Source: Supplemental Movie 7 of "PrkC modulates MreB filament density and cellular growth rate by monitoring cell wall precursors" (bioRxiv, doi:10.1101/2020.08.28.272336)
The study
The authors ask how the rod-shaped bacterium Bacillus subtilis matches cell wall synthesis to nutrient conditions, by imaging the wall-synthesis protein MreB in live cells under different media and genetic changes.

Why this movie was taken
Lipid II, the cell wall precursor, is made inside the cell and flipped across the membrane by the flippases MurJ and Amj. Here both are depleted. All cells express MreB-mNeonGreen (shown in grey), which reports where MreB is near the membrane. Four panels: left, control cells with normal flippases; right, labelled "depleted", cells with MurJ and Amj under xylose-inducible promoters (the caption gives 0.5 mM xylose for this strain). Top row, rich CH medium; bottom row, S750 minimal medium with glycerol. TIRF microscopy, which lights only the cell surface near the glass; 0.3 s exposures, one frame per second, 121 frames (about 2 min). Scale bar 1 µm. No clock is printed. Display contrast may differ between panels.

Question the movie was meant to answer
How do the distribution and behaviour of MreB in flippase-depleted cells compare with control cells, in each medium?

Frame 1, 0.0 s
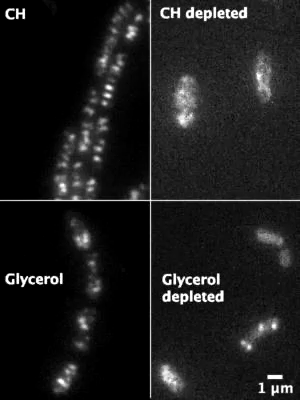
In B. subtilis, MreB assembles into short filaments on the inner face of the membrane. Other work shows that these filaments lie across the rod's width and travel around it with the Rod complex, and that the motion stops when wall synthesis is blocked (PMC5854468). Synthesis consumes lipid II. MurJ and Amj are thought to deliver it to the outer face, although a later study found that cells lacking both can grow if their lipid carrier is boosted (PMC12096821). Depleting both tests whether MreB needs flipped precursor to stay in filaments and keep moving.

The control cells have MreB assembled on the membrane. In CH, the chained cells carry many separate spots and short bands, several lying across the cell and spaced along its length, as expected for active elongation sites. The control cells in glycerol also show distinct foci, on what look like shorter cells.

The depleted cells enter the movie already altered. In CH, one cell has a mottled haze with a brighter patch at one end, and the other a lengthwise to oblique streak over haze, so much MreB is probably unassembled or disordered. In glycerol the response is mixed: two cells are nearly uniform, one holds a few compact foci, and one is bright and patchy. The visible background suggests stretched contrast, so pattern is a safer guide than brightness. Whether the remaining structures move cannot be judged yet.

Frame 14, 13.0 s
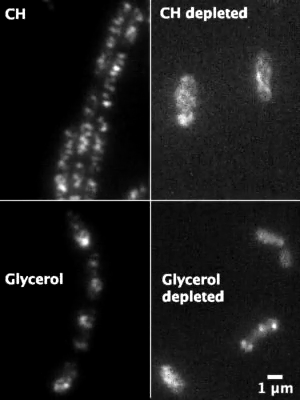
In the control cells, MreB filaments are being carried around the cell circumference, as expected if lipid II is reaching the Rod complexes. In one CH chain, the upper two of three neighbouring bands fade while the lowest brightens, and another spot further along the chain also brightens. Bleaching would dim them all together, so filaments are probably entering and leaving the thin illuminated strip of membrane. In glycerol the travel itself is visible: over the last 5 s a faint focus in the third cell drifts about 0.2 µm across the rod. Several foci in the lowest cell fade while one persists, so filaments turn over in poor medium too.

The depleted cells barely change. In CH, the end patch and the mottling stay put apart from frame-to-frame noise. In glycerol, the compact foci keep nearly the same positions, and the near-uniform cells gain none. MreB can therefore remain clustered here without obvious travel, which fits synthesis stalled for lack of flipped precursor. Those foci could be idle filaments or aggregates, and 13 s is too short to exclude slow motion.

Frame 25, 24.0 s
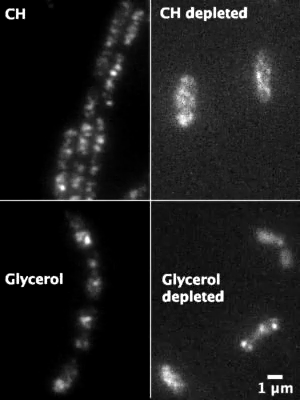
MreB keeps circulating in the control cells. In one CH chain, a bright focus dims and shifts about 0.2 µm toward the cell edge over 11 s, as expected for a filament carried sideways out of the illuminated strip. Just up the chain, a band brightens beside one that persists. These opposite, gradual changes continue to argue against simple bleaching. In glycerol, one focus in the third cell finishes crossing the rod and a second starts from the edge where the first began, while the fourth cell's focus stretches in the opposite sense. Successive filaments crossing in poor medium suggest that precursor supply still supports motion there.

The depleted cells show no comparable travel. The CH end patch stays put. The second CH cell keeps its roughly lengthwise streak, unlike the crosswise control bands, in the same place and at much the same strength as at the start; perhaps it is assembled but poorly oriented MreB that is not being driven. In glycerol, the compact foci vary in brightness but hold position, strengthening the case for stalled clusters, without separating idle filaments from aggregates.

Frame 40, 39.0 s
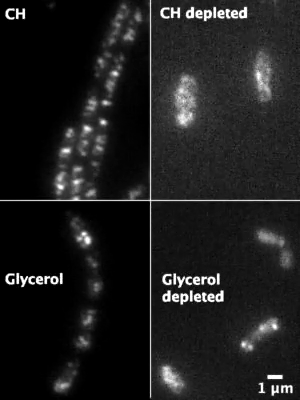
MreB filaments in the CH controls are moving crosswise, and now individual foci show it. In one chain, a focus brightens over about 8 s and shifts toward one side of the cell, while the next focus up drifts the other way, each at about 20 nm/s. The whole chain sliding on the glass would carry both together. Opposite directions fit filaments that circle independently, each probably driven by its own Rod complexes using flipped lipid II. In the leftmost chain, a diffuse spot sharpens into a crosswise band, while a bright focus nearer the bottom of that chain holds. Glycerol controls show the same independence: the third cell's second focus completes its crossing by about 34 s, and from 30 to 39 s a focus in the fourth cell travels about 0.3 µm the opposite way, roughly 30 nm/s. The top cell's bar also breaks into several spots.

The depleted cells show no comparable travel. The CH end patch and the glycerol foci remain at their sites after 39 s. The second CH cell's lengthwise streak is also unchanged. Its orientation suggests MreB that is assembled but poorly aligned, though a TIRF image cannot prove filament structure.

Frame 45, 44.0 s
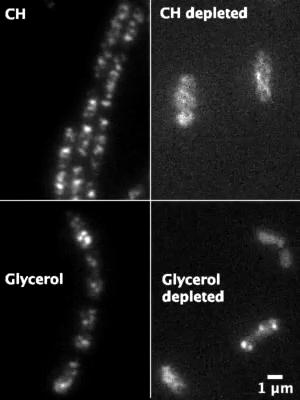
The control cells keep replacing the MreB at their lower surface, as continuing synthesis would. Over 5 s in CH, a diffuse patch near the bottom of the rightmost chain condenses into a bright focus, while a compact focus midway up that chain dims. In glycerol, the third cell's faint focus moves about 0.2 µm across the rod, while the focus crossing the fourth cell fades as it nears the far edge, as a filament leaving the illuminated strip should. A short crosswise band also appears in the upper part of the lowest cell, so filaments are still arriving and leaving in poor medium.

The depleted cells fluctuate without carrying MreB across the cell. The CH end patch stays put, and the second cell's oblique streak persists. In glycerol, one of two paired foci brightens in place. In other work, *B. subtilis* MreB moves at about 40 nm/s (PMC11208587), so a normally driven filament could cover roughly a cell width in 44 s. These foci have not, which makes ordinary motion unlikely and favours stalling, probably because too little lipid II is flipped. Subunit exchange or slight filament movement could explain the brightness changes.

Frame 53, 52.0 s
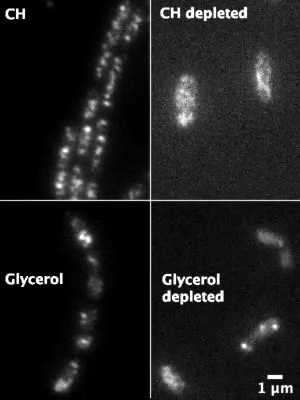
MreB keeps turning over at the surface of the control cells, and the exchange is gradual and local. Over 8 s in the rightmost CH chain, the bright focus near the bottom that condensed earlier spreads and fades, while two foci midway up sharpen and the one above them weakens into a crosswise arc. Further up the chain, separate spots merge into a nearly continuous lengthwise line, probably closely stacked filaments blurred together, so a lengthwise pattern alone does not prove misaligned MreB. In glycerol, the third cell loses its focus to a diffuse signal, while the fourth gains one at an edge, so its filaments are also still being replaced.

The depleted cells do change, but without clear crosswise travel. In glycerol, one of the paired foci fades while its partner stays nearly in place, so clusters can lose MreB, perhaps by disassembly, and are not all inert aggregates. Movement out of the illuminated layer remains possible. In CH, the end patch keeps its place, and the second cell's oblique streak persists unchanged since the start, suggesting poorly oriented MreB that probably lacks normal synthesis-driven motion.

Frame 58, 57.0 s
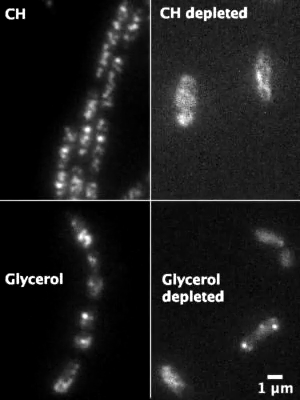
MreB exchange at the control cells' lower surface stays local, with neighbouring sites changing in opposite directions. In the rightmost CH chain, the two foci midway along that had sharpened together now diverge over 5 s: the upper one becomes brighter and more compact while the lower one fades to a diffuse remnant. Further up, another focus brightens steadily and the lengthwise line dims and begins to break up, so that arrangement lasts only about 15 s in a control cell. Filaments travelling independently through the illuminated strip would do this, although growth or loss of filaments in place could contribute. In glycerol, the fourth cell's new edge focus strengthens, the fifth cell's focus spreads into a crosswise band, and the lowest cell's upper spot fades, so turnover continues in poor medium.

The depleted cells still hold MreB at the same sites. The CH end patch, the oblique streak and the main glycerol foci all remain, again consistent with MreB that can cluster but is not being driven by wall synthesis.

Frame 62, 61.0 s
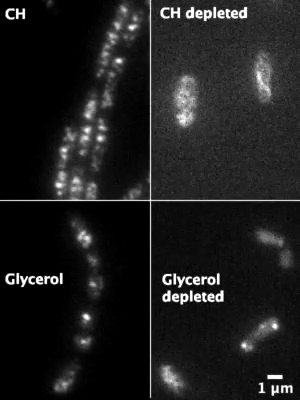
MreB filaments in the control cells keep crossing the illuminated surface, and the fourth glycerol cell shows the next crossing. The focus that appeared at its edge around 52 s has shifted toward the cell's midline over 4 s. This is roughly 0.1 µm, or about 30 nm/s, close to the pace of the earlier crossings and broadly compatible with speeds reported elsewhere, although one focus over so short an interval is only a rough guide. The third cell gains a focus near one edge. In CH, a focus in the upper right chain widens into a crosswise band while the bright one in the middle chain dims.

In the depleted CH cells, the lower part of the second cell's oblique streak stands out slightly more than before, but along the same line that has been there from the start, with its upper end in place. MreB there is probably assembled without the crosswise alignment and travel that synthesis normally supports. The end patch and main glycerol foci stay put.

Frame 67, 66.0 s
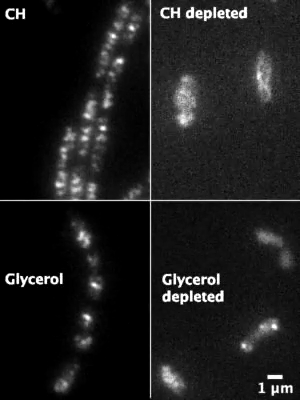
MreB filaments in the glycerol controls are still being carried across the cell. In the third cell, the edge focus seen at 61 s brightens over 5 s into a short, slightly oblique band nearer the midline, moving the opposite way to that cell's earlier foci, so filaments within one cell can circle in either direction. The fourth cell's focus keeps moving across as it stretches, and the fifth cell's band breaks into spots. Precursor delivery therefore probably still sustains motion in poor medium. In the rightmost CH chain, the upper of two neighbouring foci sharpens as the lower fades, again a local exchange.

In the depleted CH cells, the lower half of the second cell's streak loses some contrast but does not disappear, and the bright segment at its upper edge is unchanged. The end patch stays put. In glycerol, the inner focus of the upper pair regains signal after a dip, while the inner focus of the lower pair, which faded around 52 s, stays faint. MreB content at these sites therefore varies, reversibly at some, without directed travel.

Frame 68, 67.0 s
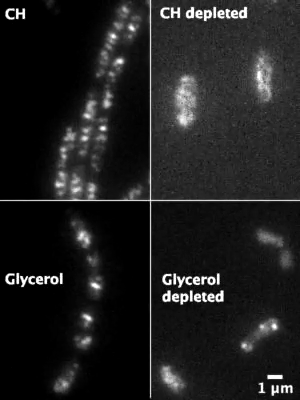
Over this single second, the control MreB filaments hold their pattern in both media. At the tens of nanometres per second known from other work, they would move less than the microscope can resolve, so this stillness does not mean they have stopped.

The depleted CH cells look grainier from one frame to the next, but this is camera noise in a dim, contrast-stretched panel: the mottling itself keeps the same pattern it has had for the past minute. That matters biologically. MreB diffusing freely along the membrane would not leave the same texture in place, so the mottled part is probably immobile clusters or other fixed structure, lying over a smoother haze that could still be unassembled protein. The end patch and the second cell's streak also persist. In the depleted glycerol cells, the compact foci stay put, but one second adds little to the case for stalling.

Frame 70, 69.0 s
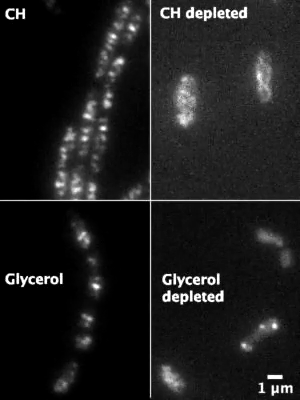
MreB in the glycerol controls is rearranging slightly, while the CH controls almost keep their pattern, as expected for filaments that move only about a resolution limit in 2 s. In glycerol, the third cell's oblique band shortens into a compact focus, and the fourth cell's bar weakens and breaks into spots. Filaments separating or partly leaving the illuminated strip could do this, but every cell in the panel dims together, by about a sixth, within one second, so a focus or illumination change contributes and I would not count this as new evidence of travel.

In the depleted CH cells, the end patch, the second cell's edge segment and the mottling all keep their pattern beneath the noise. In depleted glycerol cells, the compact foci hold position, consistent with stalling but adding little over 2 s.

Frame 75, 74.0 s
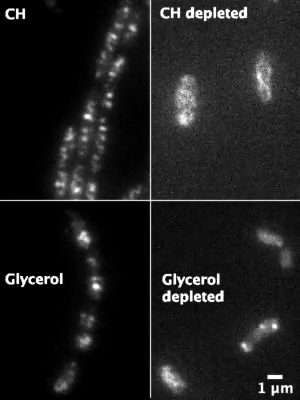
MreB filaments in the control cells keep passing through the illuminated strip independently. In CH over 5 s, the oblique band in the middle chain fades steadily while the bright focus just below it persists, and in the chain to its right a merged pair separates into two compact foci. The whole CH panel also dims by about a sixth, so these differences between neighbours are the safer evidence. In glycerol, the last of the fourth cell's focus reaches the far side as it fades, ending a crossing of about 0.6 µm that began near 52 s, or about 27 nm/s. That path is what circumferential travel predicts. The fifth cell's spots gather into a brighter focus.

The depleted CH cells keep the end patch and the second cell's oblique line, along the same path as before. A line this persistent is not noise, and MreB there is probably assembled but misaligned and undriven. In glycerol, the compact foci remain at their sites at 74 s, still consistent with stalling.

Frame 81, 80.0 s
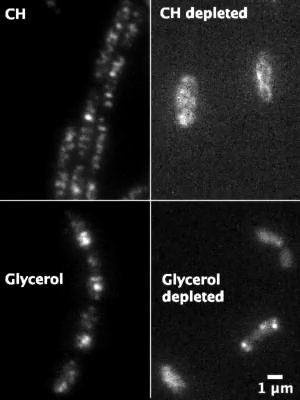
MreB in the CH controls still changes site by site, but most of the fading over these 6 s is shared. All the chains, and the separate cell at the corner, dim by about a quarter together, so focus or illumination has probably changed and this is not mass departure of filaments. Against that, a focus partway down the middle chain loses rather more, leaving a ladder of faint crosswise bands, while the bright focus just above it does not dim. The crosswise orientation fits filaments aligned around the circumference, and the extra local loss fits some leaving the illuminated strip or disassembling. In glycerol, the fourth cell's spots disperse and fade while the adjacent fifth cell's signal tightens into a brighter focus, so neither bleaching nor a shared focus shift explains both.

In the depleted CH cells, the second cell's oblique line stays recognisable throughout these 6 s, supporting a real, misaligned MreB structure. Neither it nor the end patch travels. The depleted glycerol cells keep their compact foci at both ends of the foci-bearing cell, now after 80 s, which further favours stalled filaments or aggregates over synthesis-driven motion.

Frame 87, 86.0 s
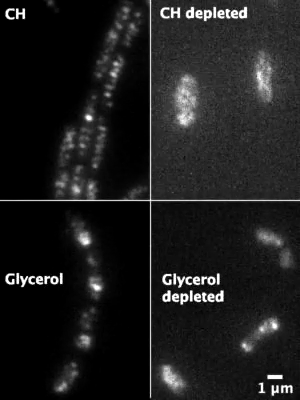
MreB filaments in the CH controls keep arriving and leaving at closely spaced sites. In the chain to the right of the persistent bright focus, a third band appears just above an existing pair at about 83 s and strengthens, while the lowest of the three fades toward one edge by 86 s. Such staggered replacement fits independently circling filaments, although local assembly and disassembly could contribute. The bright focus itself does not move in these 6 s, so some control MreB also pauses, and stillness over a few seconds cannot by itself diagnose depletion. In glycerol, the third cell's focus flattens into an oblique band and the fifth cell's spreads and dims, so filaments there are still being redistributed.

The depleted CH cells keep the end patch and the second cell's edge segment, while that cell's lower streak blurs, within its usual flicker. In depleted glycerol cells, the compact foci still hold their sites. It is this persistence over 86 s that favours stalling.

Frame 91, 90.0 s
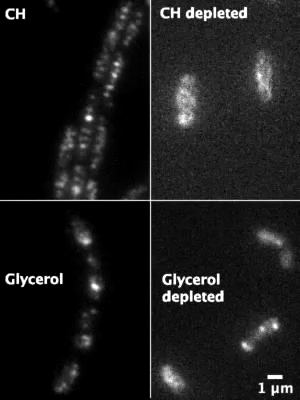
MreB in the control cells shows little clear travel over these 4 s. In glycerol every cell dims together, by about a fifth, so the fading of the top cell's bright focus and of the lowest cell's lower-end focus is mostly a focus or illumination change. What remains local is pattern: the lowest cell keeps signal along one upper edge, and the third cell's oblique band narrows to a compact focus, which fits filaments still rearranging. In CH, several crosswise bands in the lower right chain soften, while the bright focus in the middle chain still holds its place, so not all control MreB is moving. Other work finds that MreB filaments do pause, typically for about half a minute (PMC11208587).

In the depleted CH cells, the second cell's oblique line stays recognisable to 90 s on the same path, supporting a misaligned MreB structure that is not carried away. The end patch stays put. In depleted glycerol, a focus sharpens beside the persistent upper one, but the main clusters do not travel, so local MreB exchange probably continues without synthesis-driven motion.

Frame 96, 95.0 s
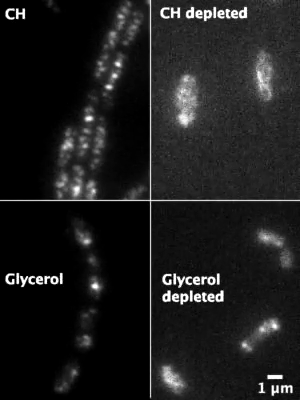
MreB filaments in the CH controls are still replaced site by site, beneath a brightening of the whole panel by about a quarter that says nothing about assembly. In the chain to the right of the persistent bright focus, the lowest of three strong foci brightens more than the rest over 5 s and widens into a crosswise band, while the faint focus just below it fades. Those opposite changes cannot come from the shared brightening. Filaments entering the illuminated strip would do this, though local growth could too. In the lower left chain, a diffuse patch gathers into a brighter focus. The persistent focus now has a crosswise shape but has not moved away, so it is probably a slow or paused filament bundle. In glycerol, the fourth cell's lower spots fade into haze and the third cell's focus holds, but all the cells dim somewhat, so that fading is weak evidence.

The depleted cells again keep their MreB in place. The CH end patch stays put, and the second cell's streak remains mostly lengthwise. In glycerol, the inner of the paired foci softens without travelling, suggesting limited local exchange at stalled clusters.

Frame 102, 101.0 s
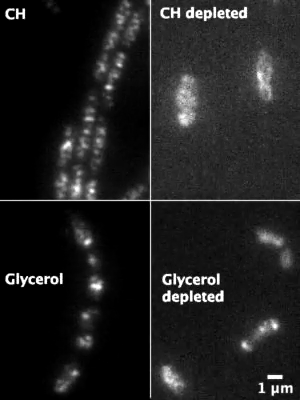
MreB that had seemed parked in the CH controls is now leaving: the persistent focus in the middle chain thins to a crosswise band and dims over 6 s. The pause I inferred was therefore probably temporary, ending with departure from the illuminated strip or partial disassembly. In the lower left chain, the gathering focus becomes a bright oblique band, so these opposite changes again argue against simple bleaching. In glycerol, MreB builds up into a new focus on the left side of the fourth cell, where there was mostly haze, while the third cell's focus widens crosswise. Filaments are still being replaced in poor medium.

The depleted CH cells keep their misaligned MreB: the end patch varies slightly in shape and the second cell's oblique streak stays anchored at the same edge. In depleted glycerol, foci remain at both ends of the same cell. Because control MreB can also pause for many seconds, the stronger evidence for stalling is that these sites persist for the whole 101 s.

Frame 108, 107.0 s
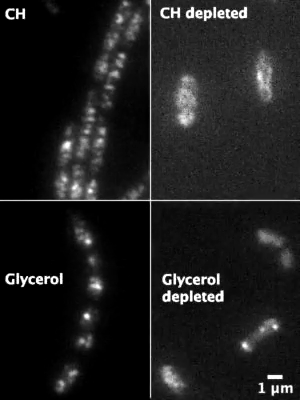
MreB filaments in the glycerol controls are still assembling or arriving at some sites while leaving others. Over 6 s the fourth cell's new edge focus becomes bright and compact, with a slight shift toward the midline, and the third cell's bright focus weakens to an oblique band. The lowest cell gains a focus near its lower end. In CH, the lower left chain's oblique band gathers into a compact focus, and a strong focus in the upper right chain fades to a faint crosswise band. The middle chain's formerly persistent focus remains a dim band within a ladder, consistent with a pause that has ended.

In depleted glycerol, the end foci sharpen without travelling. The near-uniform upper cell varies slightly in brightness, but in step with the other cells in the panel, so this is not MreB redistributing. In depleted CH, the second cell's streak and the other cell's end patch persist, so stalling remains the better reading.

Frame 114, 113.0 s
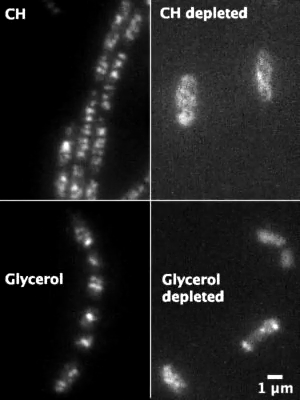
MreB travel is clear again in a glycerol control: the fourth cell's focus, which built up at one side around 101 s, has moved further across the cell. It shifts by roughly 0.2 µm in 6 s, about 35 nm/s, while the cell itself stays put. That is in the range reported elsewhere for synthesis-driven filaments, so precursor is probably still reaching Rod complexes in poor medium. The fifth cell's separate spots join into a crosswise band, and the third cell's signal resolves into two stacked bands. In CH, a middle-chain cell's faint ladder sharpens into brighter bands, while the lower left focus holds its place, perhaps another pause.

In depleted glycerol, the lower end focus weakens slightly without moving and the upper one persists; the change is close to that site's frame-to-frame variation, so it need not mean loss of MreB. The near-uniform upper cell shows no new structure. The depleted CH sites stay put.

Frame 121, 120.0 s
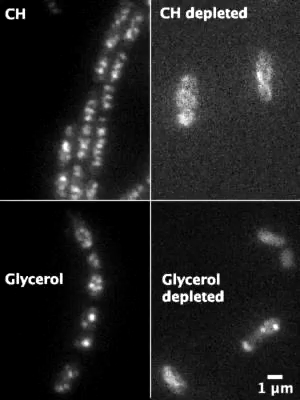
MreB in the fourth glycerol control cell has kept moving: its focus passes the midline, another 0.2 µm or so in 7 s, near the earlier pace. A second focus builds up behind it. The fifth cell's band condenses to a compact focus while the top cell's bright focus fades, so turnover remains local. In CH, a right-chain cell fills the gap between two bands with a third, and the cell below sharpens into a ladder of crosswise bands, as aligned, independently circling filaments would.

In the depleted cells, the CH end patch, the mottling and the second cell's oblique line are where they were at the start. In glycerol, both end foci remain, three of the four tracked foci having moved no more than about 0.1 µm in two minutes and the fourth about 0.2 µm, while control foci cross 0.4 to 0.6 µm in 15 to 25 s. Over two minutes, loss of flippases leaves MreB hazy, misaligned or clustered without clear travel, probably because synthesis lacks flipped lipid II. General ill health from depletion could contribute.

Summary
MreB filaments lie across the rod under the membrane and, in other work, are carried around it at about 40 nm/s by enzymes that insert flipped lipid II into the wall (PMC11208587, PMC5854468). In control CH cells, MreB forms ladders of crosswise bands whose foci appear, shift and fade independently: neighbours drift in opposite directions at about 20 nm/s around 39 s, and a focus parked from about 65 s thins by 101 s. In glycerol, MreB forms fewer foci per cell, and these travel too. The fourth cell shows it best, with successive foci crossing at roughly 25–35 nm/s (about 30–45, 52–75 and 101–120 s). The third cell's early foci cross in the opposite direction.

Flippase-depleted cells were already altered at 0 s. In CH, MreB is a mottled haze with an end patch in one cell and an oblique streak in the other. In glycerol, one cell keeps compact foci at both ends, while others are nearly uniform or patchy. These patterns are nearly frozen for two minutes: after correcting for noise, the depleted CH texture is almost the same at the end as at the start, while the control pattern is largely replaced within about 30 s. Some foci vary in brightness, but none clearly travels, probably because synthesis lacks flipped precursor.

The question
The movie largely answers it for pattern and motion. Control MreB forms discrete foci and crosswise bands that travel or redistribute in both media. Depleted MreB loses this order in both: mostly hazy with a misaligned streak in CH, variably uniform, patchy or clustered in glycerol, and immobile where it has structure. The 0, 52, 90 and 120 s frames show the difference in distribution; 30–45, 52–75 and 101–120 s show travel in a glycerol control while depleted foci stay put.

The movie does not settle the mechanism. Few depleted cells are seen, contrast differs, whole-panel brightness drifts (CH controls dim together at 70–80 s), and a smooth haze could hide slow or weak filaments. The onset is not filmed, and residual flippase or general ill health cannot be excluded. Later work found that cells without MurJ and Amj can grow when the enzyme making the lipid carrier is overproduced (PMC12096821), so carrier shortage is an alternative to a direct flipping defect.

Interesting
1. The mottling in depleted CH cells is static. Freely diffusing MreB would not keep a texture for two minutes, so part of what looks like unassembled protein may be small immobile clusters, over a smoother haze that could be unassembled. Control filaments also pause, but other work gives a typical pause of about 27 s (PMC11208587), well short of this. I am confident of the persistence, not of the cause; fixed background structure could contribute. FRAP or single-molecule tracking of MreB during depletion, with an unlabelled strain, would separate these.

2. The oblique streak is present throughout on one path, its lower half fainter late on. MreB may remain partly assembled but poorly oriented because the cell is losing its rod geometry: both depleted CH cells show a footprint about 1.0–1.2 µm wide, against about 0.6 µm for the control MreB strip, which is narrower than the whole cell. In other work MreB alignment is lost as cells become round (PMC5854468). Confidence is low to moderate: it is one cell, and a control CH cell briefly shows a lengthwise line (44–57 s), though that one dissolves. Membrane-dye widths and polarisation or super-resolution imaging would test it.

3. Depleted glycerol cells differ: near-uniform cells and a foci-bearing cell coexist throughout, with widths like their controls, unlike the wide CH cells. They may be at different stages of depletion, retain different flippase levels, or, growing slowly, have had less time to change shape. The heterogeneity is clear, the explanation a guess. A tagged flippase and nascent-wall label, followed with MreB from the start of depletion, could test it.

